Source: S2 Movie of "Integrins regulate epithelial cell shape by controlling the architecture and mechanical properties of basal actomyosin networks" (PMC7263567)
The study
The authors use live imaging, laser ablation and image analysis in the follicular epithelium of the Drosophila ovary, the single layer of follicle cells around the germline, to test what integrins (cell-matrix adhesion receptors) do in the actin and myosin networks on the basal side of these cells, which faces the surrounding basement membrane.

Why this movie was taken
It shows basal myosin in a live, cultured stage 8 (S8) egg chamber that is mosaic. Cells with red nuclei (nRFP) are controls; cells without nuclear RFP are homozygous for a null allele of mys, which encodes the only beta integrin subunit in the ovary. Sqh-GFP marks the myosin regulatory light chain. Top panel: Sqh-GFP (green) and nRFP (red). Bottom panel: Sqh-GFP alone (grey). Focus is on the basal surface. The paper says the bright dots are aggregates of the Sqh-GFP protein. No clock or scale bar is visible; the general methods give z-stacks every 30 s for up to 1 h, but the interval of this file is not stated.

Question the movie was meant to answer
Where is myosin on the basal side of control and mys mutant cells, how does it behave over time, and is it present in the actin-rich whip-like structures at cell junctions?

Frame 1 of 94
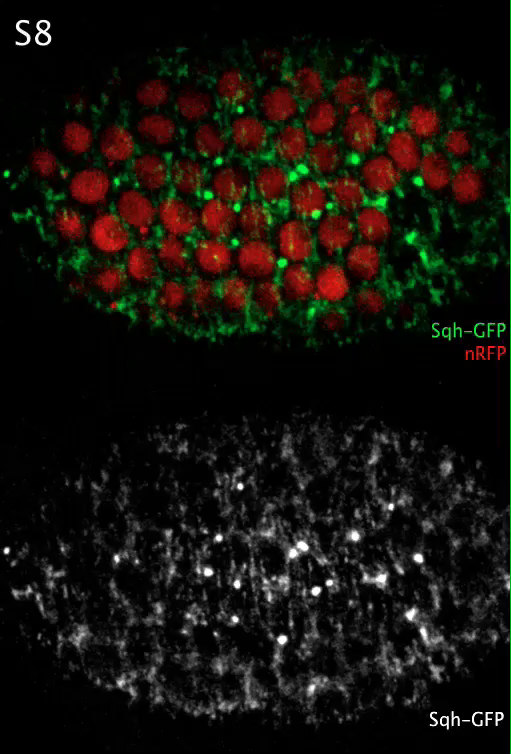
The follicle cells form a single epithelial layer around the germline, their basal sides pressed against the basement membrane. Integrins there link that matrix to actin bundles, and non-muscle myosin II, reported by Sqh-GFP on its regulatory light chain, pulls on those bundles. From other work, the bundles lie across the egg chamber's long axis and help restrain its width as it grows. The whole layer rotates around that axis through stage 8 (PMC5507772) and stops at early stage 9, when strong basal myosin pulsing begins (PMC7961075), so this stage 8 chamber may still be rotating.

The mosaic removes beta integrin from some cells, so it asks whether myosin still organises basally without this anchor. Control cells, with nRFP nuclei, fill most of the layer. A patch lacking nRFP near one pole, where Sqh-GFP signal continues, is probably mutant; at the curved margins, missing nuclei could simply lie out of the focal plane.

In control cells myosin is modest and patchy, with short, faint streaks running across the long axis, consistent with sparse, aligned bundles. In the nRFP-negative patch it forms coarser clumps and short strands between dark, rounded areas, but its strands are not clearly less aligned than at the opposite, control pole. The brightest round dots are Sqh-GFP aggregates and should not be read as contractile foci. Without a junction or actin marker, one frame cannot place myosin in whips or show its dynamics.

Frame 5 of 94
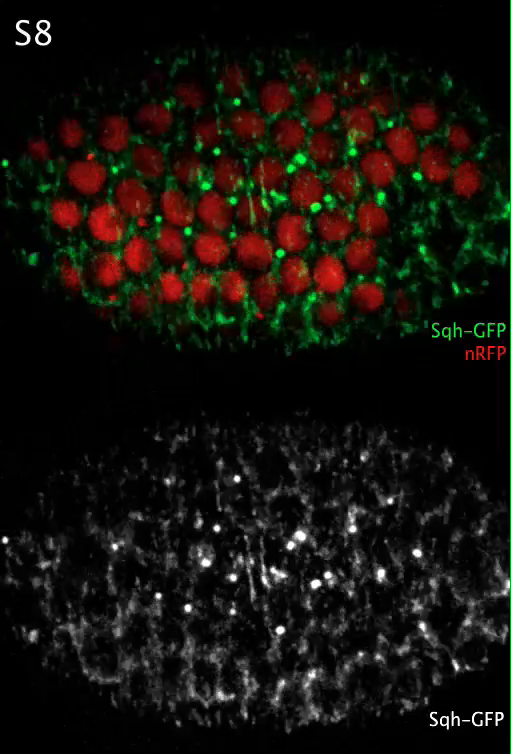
Myosin on the basal side is turning over and regrouping while the whole layer slides. Nuclei and Sqh-GFP aggregates shift together across the egg chamber's long axis by about a quarter of a nuclear width. They keep their neighbours, as expected of a sheet rotating as one, though the chamber could also be rolling. In a central control cell, faint streaks sharpen by the current frame into two long, parallel lines lying across the long axis, at its basal surface and over its nucleus. Myosin is probably being recruited along existing actin bundles anchored at both ends; a slight focus shift could add to the contrast. Another control cell shows only a short-lived cluster beside an aggregate, so neighbouring cells are not acting in step, and few have strong bundles.

In the nRFP-negative patch, the initial bright clump spreads into a chain and then breaks into thinner, branching strands. Myosin is therefore still mobile and able to assemble there, presumably without beta integrin. Its strands still lean toward the cross-axis direction overall, but no paired parallel lines form. Some strands may follow cell edges, but whips cannot be identified without an actin marker.

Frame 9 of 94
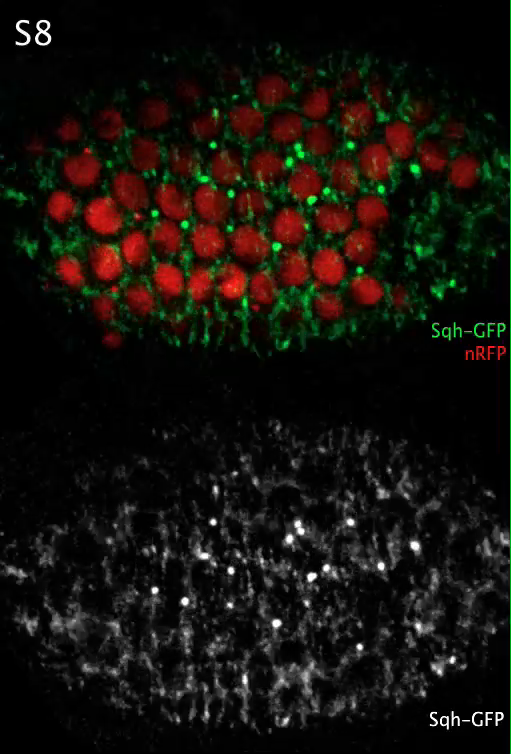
The parallel basal myosin lines in the central control cell come apart within a few frames. The longer one stays sharp briefly, then thins and breaks into a short row of beads over the nucleus, while the companion line shortens. Myosin is probably dissociating from a bundle whose actin may persist, though actin is not labelled. Another control cell builds a short rod on the same axis, which brightens, then shrinks. Loading is thus transient and out of step between neighbours, but its direction is shared, including streaks between and beyond the nuclei at one lateral margin.

In the presumed mutant patch, branched strands give way to scattered clumps, again without parallel lines, so myosin there still remodels.

The sheet keeps sliding as one. Nuclei shift by another fraction of a cell, fading at one lateral margin and appearing at the other, and the patch moves with them. Slow rotation is the likeliest reading for a chamber of this stage, with rolling in culture as the alternative.

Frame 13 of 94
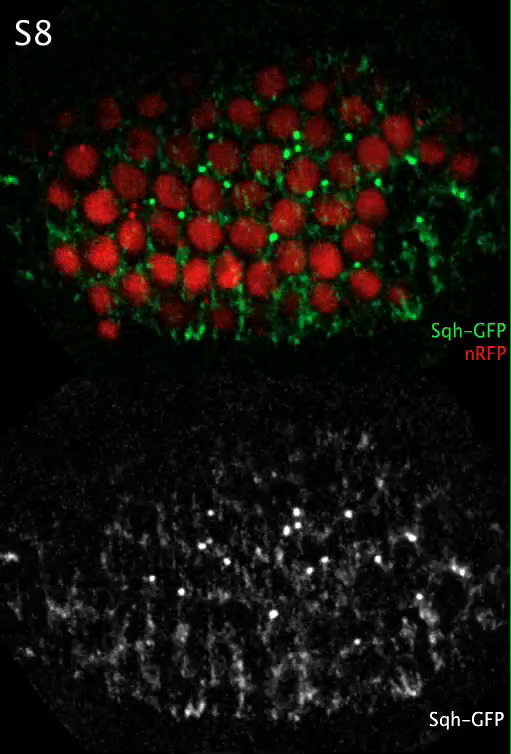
A central control cell reloads myosin onto its basal surface, so what looked like a single episode in this area now looks repeatable. Over its nucleus, one faint line lengthens, two parallel lines stand side by side, and both then fragment by the current frame. Their return on the same axis suggests that the actin bundles, unlabelled here, outlast each bout of myosin binding; two bouts do not yet establish a rhythm. In a control cell at the lateral margin, short streaks brighten and gather into a compact, hooked cluster, perhaps as contraction draws them together.

In the presumed mutant patch, clumps give way to curved strands skirting dark, rounded areas. Myosin there may be gathering near cell edges or around unlabelled nuclei, but this is not enough to call the strands whips.

Nuclei and aggregates keep moving together toward the opposite lateral margin, where Sqh-GFP dims while nuclei appear at the trailing one. That dimming probably reflects the chamber's curved surface leaving focus rather than myosin loss.

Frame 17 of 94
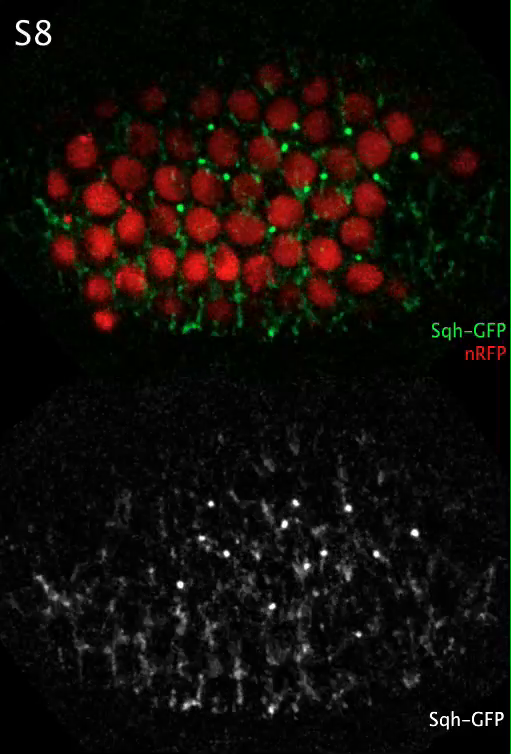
Control cells keep reorganising myosin along their shared axis, most clearly toward one lateral margin. Broad, granular Sqh-GFP patches give way by the current frame to thinner streaks lying across the egg chamber's long axis, many of them between the nuclei, and the compact, hooked cluster at the margin lasts several frames before thinning. Myosin may be redistributing along persistent basal actin bundles. However, Sqh-GFP dims over the whole layer, by about a sixth in central controls, while the nRFP nuclei brighten slightly and several aggregates fade. Bleaching or a slightly deeper focal plane therefore accounts for part of the change.

Near the centre, one control cell gathers a bright cluster beside an aggregate that is largely gone one frame later, again too brief and isolated to suggest a coordinated pulse. Myosin also brightens at the pole opposite the presumed mutant patch.

In that patch, the thick, curved strands are lost early, leaving a dimmer, fragmented network, and its signal falls by roughly two fifths. Because controls dim at the same time and myosin loading fluctuates there too, this is not evidence of permanent loss, and the thin strands still cannot be identified as whips. Nuclei continue their slow shared drift.

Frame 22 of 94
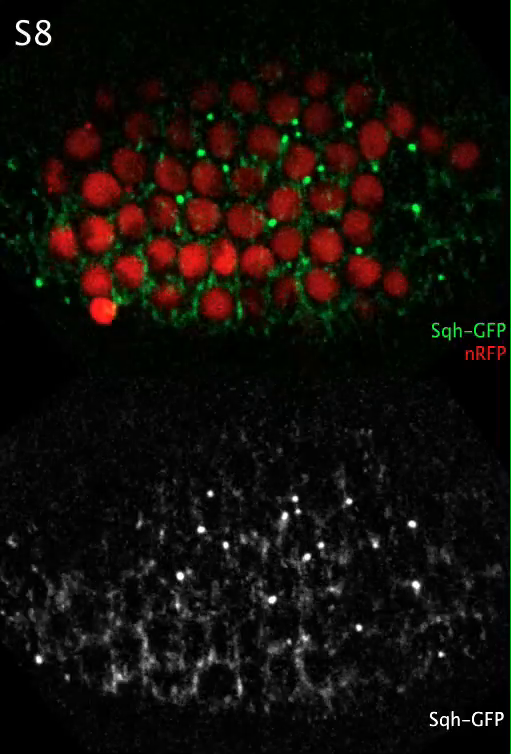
Control cells near the trailing lateral margin are gathering myosin around their perimeters as well as along the cross-axis streaks. Around one nucleus, separate streaks give way to a broken arch, and by the current frame Sqh-GFP nearly encircles it. This is probably myosin at the cell edges, perhaps at cortex or junctions. The same nucleus brightens as the layer drifts, so the section may simply be cutting deeper into this curved margin; the ring need not be new basal recruitment.

Myosin at the pole opposite the presumed mutant patch loses its bright strand and becomes a dim, granular network, so that loading was transient.

In the presumed mutant patch, a curved strand briefly runs from a newly visible aggregate, then breaks up while the aggregate stays bright. Myosin still assembles and disperses there, without lasting parallel order. The strand's curve could follow a cell edge, but it cannot be called a whip. Other aggregates also come into view, probably through movement or focus.

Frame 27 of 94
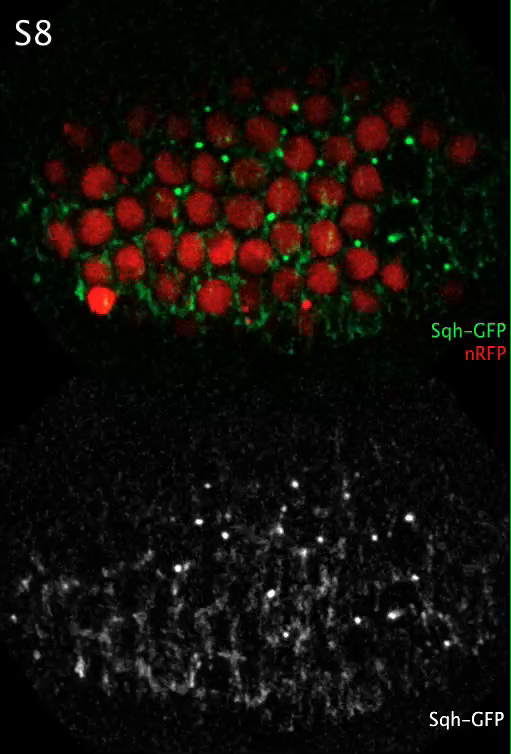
The near-complete myosin ring around a control nucleus at the trailing margin loosens over several frames, first to a boxier outline and then to separate arcs, although the nucleus stays equally visible. Deeper sectioning alone therefore explains it poorly. Myosin probably sits near this cell's edge and is remodelled there, since arcs still line about half of the outline by the current frame. Beside the same nucleus, a thick cross-axis rod flares and fades to thin, curved strands, while a second rod beside the brightest marginal nucleus lasts longer and shrinks to a clump. Control cells bordering the presumed mutant patch also gain several fine, parallel cross-axis streaks, some over nuclei, which partly fragment by the current frame. Loading onto streaks and rods is brief and local, on a shared axis, while myosin near cell edges lasts somewhat longer.

In the patch, myosin gathers into a branched cluster, rearranges into short arcs and disperses, leaving compact bright spots, at least some probably aggregates. Control nuclei flank the patch on both sides, with a faint new one at the trailing margin, strengthening the case that its cells truly lack nRFP. Myosin can thus concentrate there without lasting parallel order, but no whip is identifiable.

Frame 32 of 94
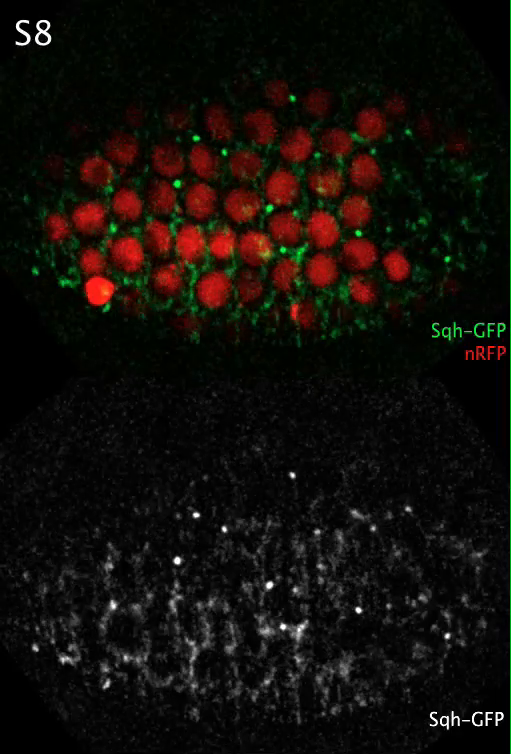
Control cells keep loading myosin in short, local bouts on their shared cross-axis direction. Several fine parallel streaks become clearer across the middle of the control region, then break into dots and short pieces. Near the centre, one control cell then gains Sqh-GFP over its nucleus, and a branched cluster brightens beside a neighbouring aggregate by the current frame. The aggregate was already there, so only the branched signal suggests new recruitment. Toward the trailing margin, myosin forms a ladder of streaks between nuclei with partial arches around some, probably a mix of basal bundles and cell-edge myosin. The rod beside the brightest nucleus disperses.

In the presumed mutant patch, a thick hooked strand assembles, shortens a frame later and is scattered by the current frame. Without beta integrin, myosin can apparently still concentrate, but not in lasting parallel lines; the strand cannot be assigned to a whip. An elongated bright spot near the control border fades over several frames, as expected of dispersing myosin. The round aggregate that had stayed bright in the patch is instead lost within a frame, probably by leaving the focal plane. The shared drift continues.

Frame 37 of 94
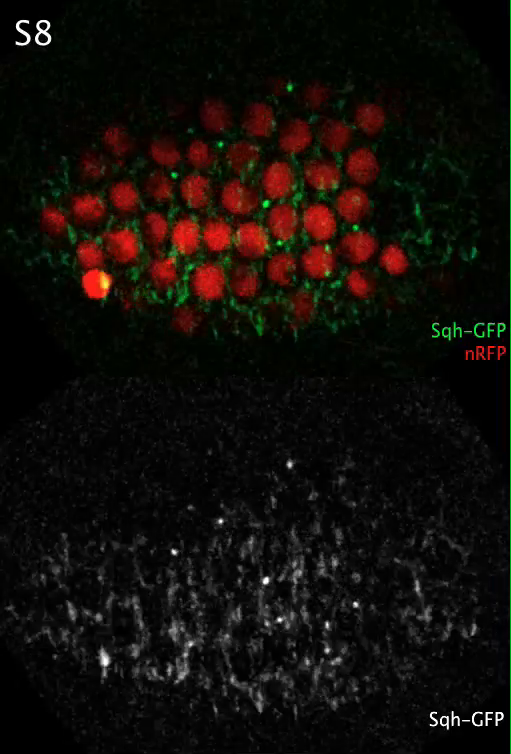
Control cells assemble and dismantle myosin locally, again on the shared cross-axis direction. The branched cluster beside the central aggregate is lost within about two frames while the aggregate remains, supporting the view that only the branches were newly recruited myosin. Toward the trailing margin, thick strands join into curved, partly enclosing lines between control nuclei, then break into clumps a frame later. By the current frame, many short parallel streaks lie across the central control cells, and Sqh-GFP flares beside the brightest nucleus. Some aggregates dim at the same time, so slightly changed focus may contribute to the fine streaks.

In the presumed mutant patch, myosin first gathers into a branched clump, condenses to a short bright strand, then gives way to longer, thin strands that bend around dark, rounded areas and persist into the current frame. This netlike layout suggests myosin along cell edges rather than in parallel bundles. It would suit whips at junctions, but without actin labelling that remains a guess.

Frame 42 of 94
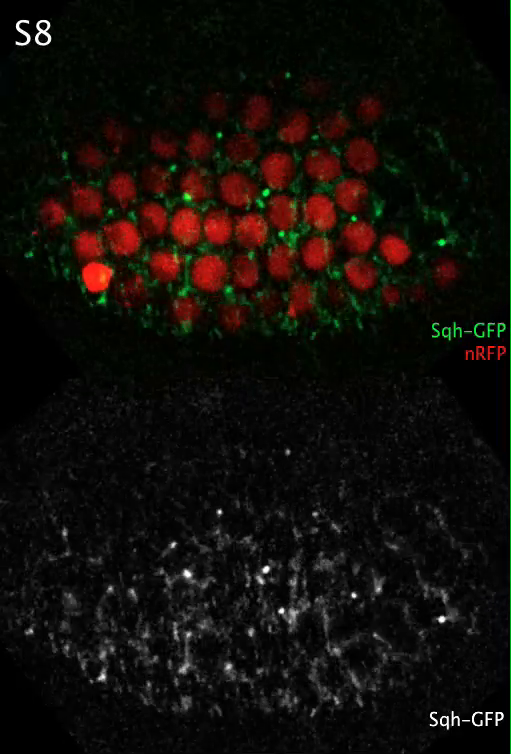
Myosin in the presumed mutant patch keeps returning to a netlike layout. The thin strands first collapse into clusters and scatter. Sqh-GFP then reassembles into arcs that nearly enclose dark, rounded areas about the size of a control nucleus, and by the current frame these are a chain of curved strands with one bright spot. The dark areas have kept pace with the neighbouring control nuclei as the sheet drifts, so they are probably the unlabelled nuclei of the mutant cells, with myosin gathering at the cell periphery around them. Strands run about as far from these centres as cell-edge myosin does in controls. Whips remain unproven without actin. Control nuclei emerging at the patch's trailing side further support its mosaic boundary.

Control cells meanwhile swap one set of cross-axis streaks for another. The fine streaks fade, thick rods flare between nuclei toward the trailing margin, and a single line crosses one nucleus. A central cluster then forms and thins within about a frame, leaving a bright spot that is probably the aggregate seen earlier. The flare beside the brightest nucleus also fades, so bouts remain local and unsynchronised.

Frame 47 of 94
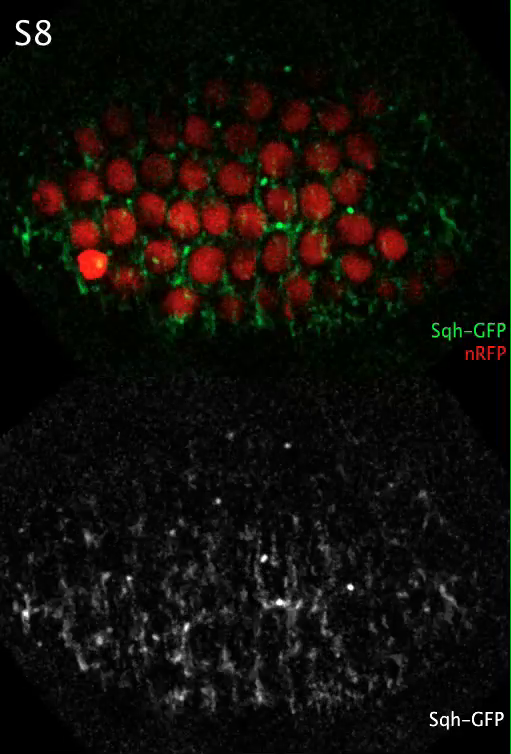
Control cells line up myosin more clearly along their shared axis, while the presumed mutant patch rebuilds its net and then thins it. Toward the centre, granular Sqh-GFP first brightens broadly, then resolves into long, broken parallel streaks, some lying over nuclei and others between them. Their reappearance fits repeated loading onto persistent basal actin bundles, although aggregates brighten and then dim over the same frames, so focus may contribute. By the current frame, a short strand also extends along the egg chamber's long axis from a central aggregate, between control nuclei. Because it runs across the bundle direction, it is probably cell-edge myosin. At the pole opposite the patch, myosin also gathers into a small branched cluster.

In the patch, arcs outline dark, rounded areas, then break into dim dots before a short, bent strand forms. Single strands last only a frame or two, but new ones appear along the same outlines, which travel with the sheet. Myosin therefore turns over quickly on a layout that persists, probably the cell periphery, presumably without beta integrin. Controls also show apparent edge myosin, so that location alone does not distinguish mutant cells or identify whips.

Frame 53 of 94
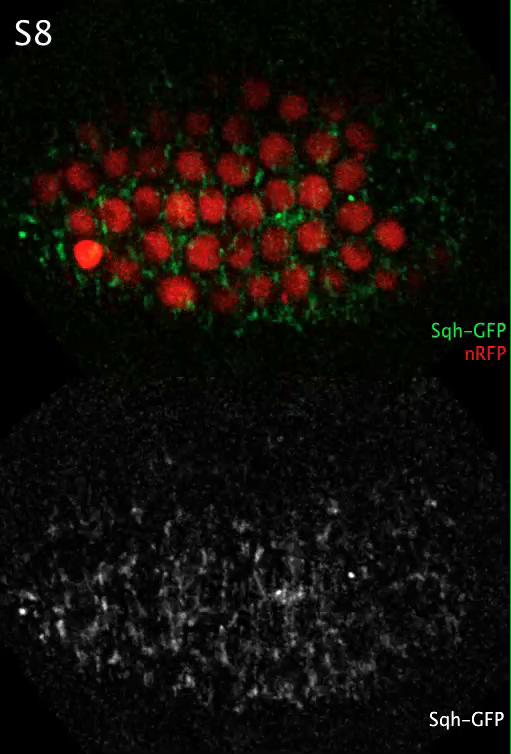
Control cells dissolve their long cross-axis streaks into short pieces while new bouts start elsewhere, so loading remains brief and local. In one trailing-margin control cell, Sqh-GFP over the nucleus forms a sharp strand, thins and is largely gone two frames later while the nucleus stays clear, which fits myosin leaving a basal bundle. The long-axis strand at the central aggregate also disperses quickly, but a small branched cluster gathers there again by the current frame. This may be a site of repeated recruitment, although the aggregate's own signal complicates that reading. Near the pole opposite the presumed mutant patch, a strand lengthens beside the brightest nucleus, then breaks up.

In the patch, a curved strand becomes a hooked, branched cluster, condenses to a compact clump and disperses. Thin, curved pieces appear briefly before scattered dots remain. Myosin may be contracting its network before disassembling, presumably without beta integrin, but no lasting parallel array or identifiable whip forms. Some aggregates fade too, so focus may contribute to the granular look.

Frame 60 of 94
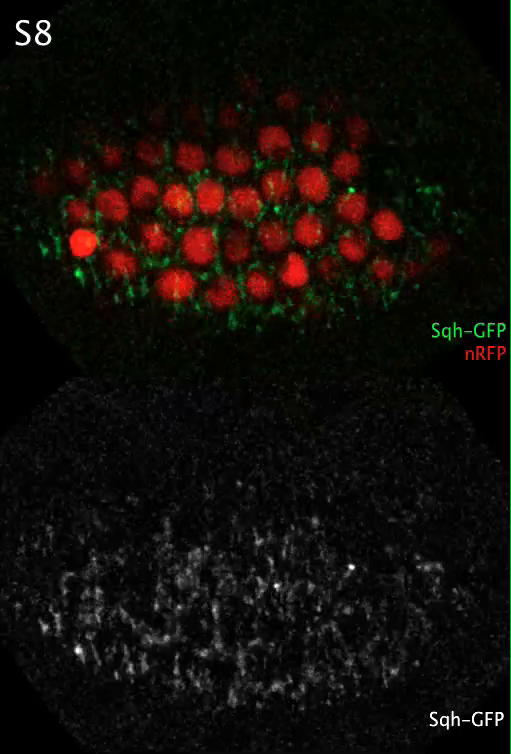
Control cells again switch bouts of myosin loading between places. The branched cluster at the central aggregate disperses within two frames and leaves only the dot, while a central control cell gathers granular Sqh-GFP over its nucleus and keeps it for several frames. In a trailing-margin cell, a cross-axis line over the nucleus also persists for a few frames, then weakens, consistent with myosin loading onto a basal bundle. Near the brightest nucleus, by contrast, a short beaded strand is gone a frame later. Bout length thus varies between cells, while the cross-axis direction recurs.

In the presumed mutant patch, myosin forms an arch beside a bright dot, which gives way a frame later to a thick, curved strand, one of the brightest in the patch for many frames. The strand then shortens to a wedge against the dot, as if the network were contracting, and disperses. The dot lasts a few frames longer before disappearing, perhaps an aggregate leaving focus, and a bent, branched strand follows by the current frame. Myosin assembly there still recurs, presumably without beta integrin, but again without parallel order or identifiable whips. Nuclei fading at the leading margin show that the shared drift continues.

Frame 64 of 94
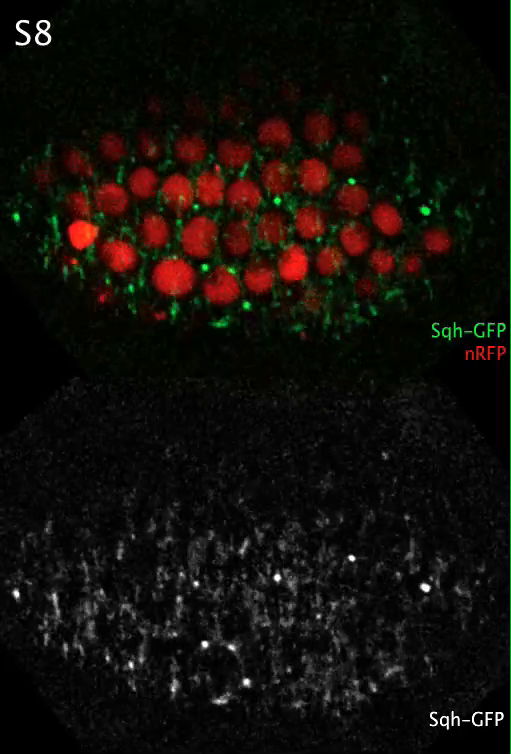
Control cells keep a fine, cross-axis pattern of myosin while individual strands come and go. A curved strand reaches out from the central aggregate and is lost a frame later, leaving the dot, so recruitment there recurs. At the trailing margin, long parallel streaks sharpen beyond the nuclei and break up by the current frame, and streaks strengthen near the pole opposite the presumed mutant patch. Both fit brief loading onto aligned basal bundles. Beside one control nucleus, a thin arc joins newly bright dots, probably marking the cell's edge.

Several dots brighten together in separate cells, and nuclei sharpen at the trailing margin. A slightly deeper focal plane, with continued drift, explains this better than simultaneous myosin aggregation.

In the patch, the bent, branched strand is gone within a frame. A compact, very bright dot then appears among short fragments, probably an aggregate entering focus rather than the strand condensing. No parallel array or identifiable whip forms there.

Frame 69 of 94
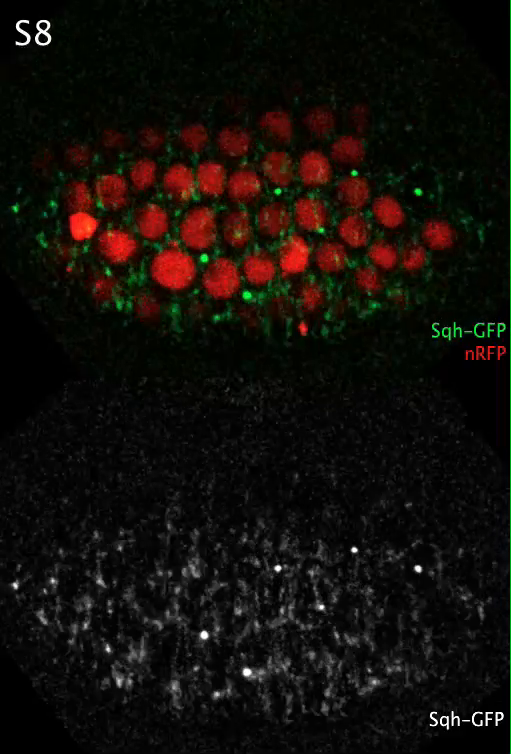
Control cells continue to exchange myosin along their shared cross-axis direction. Toward the trailing margin, the thin arc beside one control nucleus is lost within a frame, long parallel streaks then sharpen between and beyond the nuclei, and by the current frame they are shorter, clumped pieces. This again fits brief loading onto aligned basal bundles. Near the central aggregate, a short strand forms along the egg chamber's long axis between control nuclei and breaks up a frame later, probably another bout at a cell edge.

In the presumed mutant patch, the compact dot stays bright and round, which supports its being an aggregate. It travels in the drift direction but runs ahead of the neighbouring control nuclei by nearly half a nuclear width, so it is probably moving within its cell as well. Around it, myosin briefly forms an arch, later a strand leading away, and both are largely gone by the current frame. Networks there still assemble, presumably without beta integrin, but without parallel order, and none can be called a whip.

Nuclei emerging at the trailing margin and dimming at the leading one show that the drift continues.

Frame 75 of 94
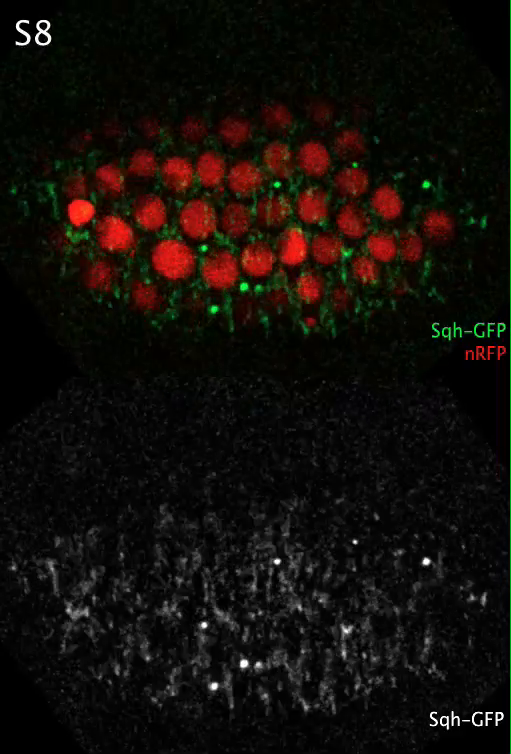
Control cells keep loading myosin at separate sites. Over one central control nucleus, fine parallel cross-axis streaks become clear, hold for a few frames and then weaken, as expected of myosin coming and going on a basal bundle. At the pole opposite the presumed mutant patch, short strands near the brightest nucleus give way to a branched cluster that lasts into the current frame, beside a newly distinct cross-axis strand. Another branched cluster appears between control nuclei nearer the patch. Clumped or branched myosin therefore does not by itself mark the loss of beta integrin.

The drift has now carried much of the patch toward the curved leading margin, where the whole layer leaves focus, and control nuclei occupy most of the space behind it. In what remains, a short-lived link beside the compact dot disappears, leaving sparse fragments with no lasting parallel array or identifiable whip. That sparseness may come from position rather than from myosin loss. A pair of short strands near that pole cannot be assigned to mutant or control cells. The dot slips slightly poleward relative to nearby nuclei, which fits an aggregate moving within its cell.

